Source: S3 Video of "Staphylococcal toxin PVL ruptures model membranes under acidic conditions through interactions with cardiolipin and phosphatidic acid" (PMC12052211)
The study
The authors examine how PVL, a two-subunit pore-forming toxin, acts on human macrophages, which host factors and lipids matter, and what happens to lysosomes, mitochondria and the plasma membrane of treated cells.

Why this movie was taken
It is one of a set comparing untreated wild-type, PVL-treated wild-type and PVL-treated mutant cells. Here, THP-1 human monocytes differentiated into macrophages lack SGMS1 (sphingomyelin synthase 1; CRISPR knockout, clone 1) and are given purified PVL (62.5 ng/ml in the matching figure). LysoTracker Red (red) marks acidic organelles such as lysosomes; Draq7 (blue, looking cyan here) is a DNA dye that enters only cells whose plasma membrane is no longer intact. Both are overlaid on grey bright-field. Single panel, widefield, 10x objective, 37°C. One frame every 15 min by the caption; the printed clock, read as hours:minutes, runs from 00:00 to 04:00 over 17 frames. No scale bar is visible.

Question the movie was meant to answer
In SGMS1-deficient macrophages given PVL, do the LysoTracker Red and Draq7 signals change over time, and if so when and in which cells?

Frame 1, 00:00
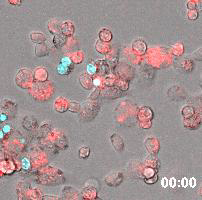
These are human macrophages, differentiated from THP-1 monocytes, in which loss of SGMS1 should cut the Golgi synthesis of sphingomyelin from ceramide and so alter the lipids of the plasma membrane and endolysosomes. In a healthy macrophage, the V-ATPase pumps protons into lysosomes, and LysoTracker accumulates there because acid traps it; an intact plasma membrane keeps Draq7 away from the DNA. From other work, PVL's LukS subunit binds C5a receptors, recruits LukF and assembles an octameric pore [PMC5308273], and SGMS1 came up in a screen for genes whose loss lets human myeloid cells survive PVL [PMC7076806]. The experiment asks whether cells lacking SGMS1 still lose lysosomal acidity, membrane integrity or both, and in which order.

At the start, most macrophages hold both barriers: they exclude Draq7 and retain LysoTracker, which is strongest in one spread macrophage, clear in many rounded cells and granular in other spread ones. Acid loading already varies widely, with some flattened cells nearly unlabelled, so a dim cell is not necessarily a damaged one. About eight cells, mostly within or beside clumps, have strongly Draq7-stained nuclei, and a ninth, faint spot lies inside the lower-left clump. They probably died during differentiation or handling, though very early toxin action cannot be excluded because the delay since PVL addition is not given. These cells set the baseline against which new permeabilisation must be counted.

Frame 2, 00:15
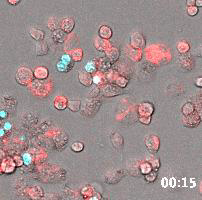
Most SGMS1-deficient macrophages still keep both their acidic lysosomes and an intact plasma membrane after this interval. LysoTracker persists in the bright rounded cells and in the strongly loaded spread cell, with no general fall, so proton pumping is still keeping pace with any leak. The Draq7-positive nuclei are essentially those present at the start, which supports reading them as a baseline of dead cells rather than the leading edge of a wave of lysis. One additional Draq7-positive cell sits at the lower margin, but the field has shifted slightly and may simply have brought it into view.

Many cells also remain active. The small isolated macrophage has moved toward the neighbouring clump and become smooth and oval, and a LysoTracker-rich spread cell has redrawn its arms. Such remodelling suggests that actin and ATP supply still work. This fits either resistance to PVL or a delay before damage; one interval cannot separate them.

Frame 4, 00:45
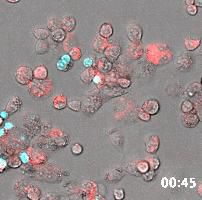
One SGMS1-deficient macrophage at the left-hand edge has probably lost both barriers, while nearly all the others still exclude Draq7. At 00:15 a rounded, LysoTracker-bright cell lay there; by 00:30 its place was pale, without LysoTracker and with a first trace of Draq7, and by 00:45 Draq7 is clearly stronger. Loss of acid label together with rising DNA staining is what failure of the plasma membrane would give, and 15-minute sampling cannot say whether the lysosomes failed first. The cell is cut by the field edge, so a dead neighbour sliding into its place is possible; a LysoTracker rim that remains may belong to another cell.

Across the field, LysoTracker is about a third weaker than at 00:00, clearly so in the branched spread cell near the centre, while the core of the brightest spread macrophage is unchanged. The background tint has fallen too, and untreated wild-type cells in the matching movie dim by about a quarter over the same time, so general loss of lysosomal acidity is not shown. PVL-treated wild-type cells have lost more than half by this point.

Macrophages still change shape: one rounded cell has become cup-shaped and another, above the left-hand dead cells, has elongated. Widespread lysis has not begun.

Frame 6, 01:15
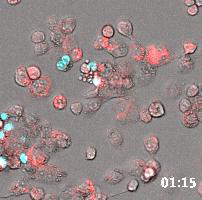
One SGMS1-deficient macrophage at the left side of the central clump has broken up, by a route that looks apoptotic rather than lytic. It was still smooth at 01:00, and by 01:15 a cluster of small round bodies occupies its place, pressed against a nucleus that was Draq7-positive from the start. The bodies themselves exclude Draq7, and the largest keeps some LysoTracker signal, so the fragments probably remain sealed, as when caspases drive actomyosin blebbing. Whether PVL triggered this or it is background death cannot be told from one cell.

Elsewhere both barriers hold. The other Draq7-positive nuclei are essentially the earlier ones; the edge cell that appeared to stain from 00:30 brightened further by 01:00. LysoTracker has not fallen further since 00:45: the field average is steady, the brightest spread macrophage stays strongly loaded and the brightest patches in the upper central clump are somewhat stronger. A toxin that was steadily draining lysosomes across the population would have lowered it again.

Macrophages still crawl: the small isolated cell has travelled about a cell diameter or more, and another near the lower margin has moved while joined to a long thin strand, probably a retraction fibre.

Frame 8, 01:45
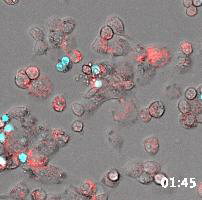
Most SGMS1-deficient macrophages still behave as living, motile cells an hour and three-quarters into the recording. The small isolated cell has crawled more than two diameters toward the spread cells below the central clump, and the cell that trailed a strand now sits over a flattened neighbour. A bright rounded cell has moved from on top of the lower-right group to its margin, and the pear-shaped cell near the top has moved against its rounded neighbour, with a thin strand still running back toward the spread cells it left. Such movement needs ATP and a working actin cortex, so it argues against widespread pore damage or energy failure.

Most lysosomes also remain acidic: the core of the brightest spread macrophage is as strongly loaded as at the start, and many rounded cells keep LysoTracker. The field as a whole is dimmer, at roughly half its starting level, but the background tint has dropped and the focus is softer here, so this is not good evidence of lost acidity.

Draq7 now marks one more nucleus, at the right-hand edge from 01:30. The field barely shifted over this time, but the cells there are moving and this one is cut by the edge, so it may have come into view already dead. The fragments of the broken-up cell have become fewer and more dispersed, and the largest still excludes Draq7, which supports apoptosis without early lysis.

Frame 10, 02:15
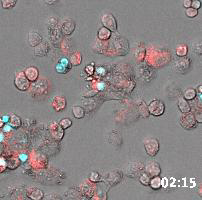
SGMS1-deficient macrophages still keep a working cortex and sealed plasma membranes past two hours, with no clear new Draq7-positive nucleus; a very faint signal near the lower margin is too weak to call. The small isolated cell is the best evidence: by 02:00 it had polarised with a narrow trailing tail, and it has now crawled to the edge of the lower-left clump, where it touches a LysoTracker-rich cell. That cell had first drawn in its arms to round up, then elongated. The bright rounded cell has left the flattened neighbour it sat on and moved more than a diameter away. Directed crawling needs ATP and ion gradients, so extensive pore damage is unlikely in these cells.

Lysosomes remain acidic in the brightest spread macrophage and several rounded cells. The isolated LysoTracker-rich cell has turned from smooth to lobed since 02:00, which could be ruffling or early blebbing; it retains LysoTracker and excludes Draq7. The largest fragment of the broken-up cell has become irregular in outline at about the size it had at 01:45, still without Draq7. Beside it, the dead nucleus at the edge of the central clump has been displaced about a cell diameter inward since 01:00, when the fragmentation began; neighbours may be dragging it.

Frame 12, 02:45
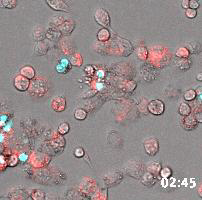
SGMS1-deficient macrophages remain motile at 02:45, with intact membranes across most of the population. A small rounded cell, probably the one that earlier sat on a flattened neighbour, pulled away from the lower group by 02:30 and then crawled on. It now drags a tapered tail that looks like a uropod pulled in by myosin, and it excludes Draq7. Another polarised cell has entered at the top.

The isolated LysoTracker-rich cell was already round again by 02:30 and stays acidic and Draq7-negative, so its lobes were reversible ruffling or blebbing rather than committed apoptosis.

Lysosomes show no general loss of acidity: LysoTracker persists in the brightest spread macrophage and in the paired rounded cells on the left. I see no clear new Draq7-positive nucleus. Beside the left-hand dead cells, one rounded cell has lost its distinct outline and a neighbouring Draq7 signal looks broader. That dim extension was already present by 01:00, well before the cell faded, and the total Draq7 signal of the group has not risen, so the cell more likely spread or moved out of view than lysed. The broken-up cell has scattered further into small, Draq7-negative bodies.

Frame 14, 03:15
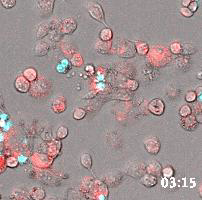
Membrane integrity and lysosomal acidity still hold in most SGMS1-deficient macrophages after three and a quarter hours. LysoTracker stays strong in the brightest spread macrophage. The isolated LysoTracker-rich cell has changed shape again, with acidic organelles now concentrated on one side; it remains Draq7-negative, which supports active remodelling rather than committed apoptosis.

The small tailed cell flattened by 03:00 on a long strand reaching the lower clump, then became pear-shaped and shifted slightly back along it. My uropod reading now looks less likely: the strand probably acts as an adhesive tether. Near the top, a spread macrophage has retracted its long extension.

Draq7 has appeared in or under a LysoTracker-rich cell at the lower margin from 03:00. The field is steady over this interval, so drift does not explain it: either this cell has become permeable, or the moving clump has carried up a dead cell, perhaps the one glimpsed there at 00:15. At the left-hand edge the reverse has happened. The Draq7-positive cell first seen at 00:30 is out of sight and a strongly LysoTracker-loaded cell fills its place; since dead nuclei do not normally lose Draq7, this is movement rather than recovery. The faint Draq7 spot in the lower-left clump is no brighter than at 00:00. The largest apoptotic-looking fragment has rounded up and still excludes Draq7.

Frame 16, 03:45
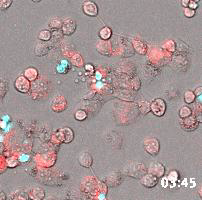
SGMS1-deficient macrophages remain mobile and sealed at 03:45, with no clear new Draq7-positive nucleus. The faint Draq7 signal in the lower-left clump has not brightened, so it is probably an out-of-focus or weakly stained nucleus rather than a cell progressively losing its barrier.

Beside it, the LysoTracker-rich elongated cell has moved up within half an hour, contracted and pressed against the rounded cell it touched, which now looks larger. They may be overlapping or one may be engulfing the other; this view cannot decide. Near the top, the tailed macrophage has pulled in its tapered end and rounded, leaving only a thin strand to its neighbour. The lower tethered cell has also rounded, which supports adhesive tethers.

Lysosomes stay acidic: the brightest spread macrophage has become more compact but keeps strong LysoTracker, and a rounded LysoTracker-rich neighbour has moved onto its edge. The apoptotic-looking fragments still exclude Draq7.

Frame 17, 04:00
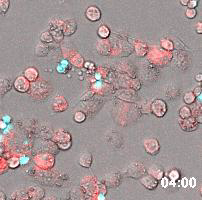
SGMS1-deficient macrophages end the four hours with most plasma membranes sealed and no general collapse of lysosomal acidity. The brightest spread macrophage remains strongly loaded with LysoTracker, though its core is about a quarter weaker than at the start, and the Draq7-positive nuclei are essentially the earlier ones. The weak Draq7 spot in the lower-left clump is sharper than at 03:45 but no brighter than at 00:30, so a change of focus on an old nucleus explains it better than late permeabilisation.

Cortical activity continues. The pair beside that clump has rearranged, with the granular LysoTracker-rich cell now partly covering its clear neighbour; two outlines persist, favouring overlap over completed engulfment. The crescent-shaped cell in the clump has rounded while staying acidic. In the upper-left group, lobes have appeared on a Draq7-negative cell, perhaps ruffling or early blebbing. The largest apoptotic-looking fragment has split into smaller bodies without Draq7.

In the matching movie of PVL-treated wild-type cells, LysoTracker halves within 15 minutes and Draq7-positive nuclei rise from a few to more than thirty by 04:00. Occasional deaths without such a wave fit reduced sensitivity to PVL, in line with the recovery of SGMS1 in a PVL-resistance screen [PMC7076806]. How altered sphingolipids would protect, by less toxin binding, poorer pore assembly or another route, is not shown here.

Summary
PVL's two subunits assemble into a membrane pore, so this movie follows two barriers in SGMS1-deficient macrophages: lysosomal acidity, which retains LysoTracker, and the plasma membrane, which excludes Draq7. At 00:00 most cells held both, although acid loading varied widely and about eight nuclei were already strongly Draq7-positive. LysoTracker over the field dropped by about a third by 00:45 and to roughly half around 01:45–02:30, then recovered to about 70% by 04:00. Background tint moved with it and untreated wild-type cells dimmed at least as much by the end, so no sustained collapse occurred. One left-edge cell probably lost both barriers: its LysoTracker vanished by 00:30 while Draq7 climbed until 01:00. A cell beside the central clump broke into Draq7-negative bodies by 01:15, probably by apoptosis; these dispersed until the end. Other added nuclei, at the right edge from 01:30 and the lower margin from 03:00, may have moved into view already dead. Throughout, cells crawled, extended or retracted tethers and reversed shape changes, which requires ATP and a working actin cortex. Most cells were therefore still viable at 04:00.

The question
Neither signal changes across the population in the way toxin damage would produce. LysoTracker fluctuates without progressive loss, and the brightest spread macrophage stays loaded from 00:00 to 04:00, its core about a quarter weaker at the end. Draq7 stays largely confined to nuclei stained at the start; the best candidate for new staining is the left-edge cell from 00:30, followed by the lower-margin cell from 03:00. The weak spot in the lower-left clump is present from 00:00 and is brightest at 00:30, so it is not late permeabilisation. In the matching wild-type movie, PVL halves LysoTracker within 15 minutes, leaves roughly a quarter by 04:00, and raises Draq7-positive nuclei from a few to more than thirty. A second SGMS1-deficient clone given PVL shows no rise in Draq7-positive nuclei. The comparison supports protection when SGMS1 is lost, in line with a PVL-resistance screen [PMC7076806], but each condition is one small field, edge cells stay uncertain, and the mechanism is not shown.

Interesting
1. A Draq7-positive nucleus at the edge of the central clump moved inward by more than a cell diameter between 01:00 and about 03:00, starting as its neighbour fragmented, then settled beside another dead nucleus amid LysoTracker-rich material. A living neighbour may have dragged or engulfed the corpse. Moderately sure of the movement, unsure of engulfment. Confocal stacks with a membrane label, with and without cytochalasin D, would test it.

2. The fragmented cell's bodies stayed Draq7-negative and at least partly uncleared for almost three hours, despite nearby macrophages. This could mean slow clearance, perhaps altered by changed sphingolipids. Fairly sure of fragmentation; the cause is speculative. Annexin V, a caspase inhibitor and measured uptake in wild-type and knockout cells, with and without PVL, would test it.

3. Lysosomal loading differs persistently between neighbours: some spread cells stay bright while others stay dim. This may reflect differentiation state or lysosome number and could affect toxin sensitivity. Sure of the heterogeneity, unsure of its meaning. Ratiometric pH imaging with LAMP1 and C5aR1 labels would separate acidity, organelle content and receptor level.

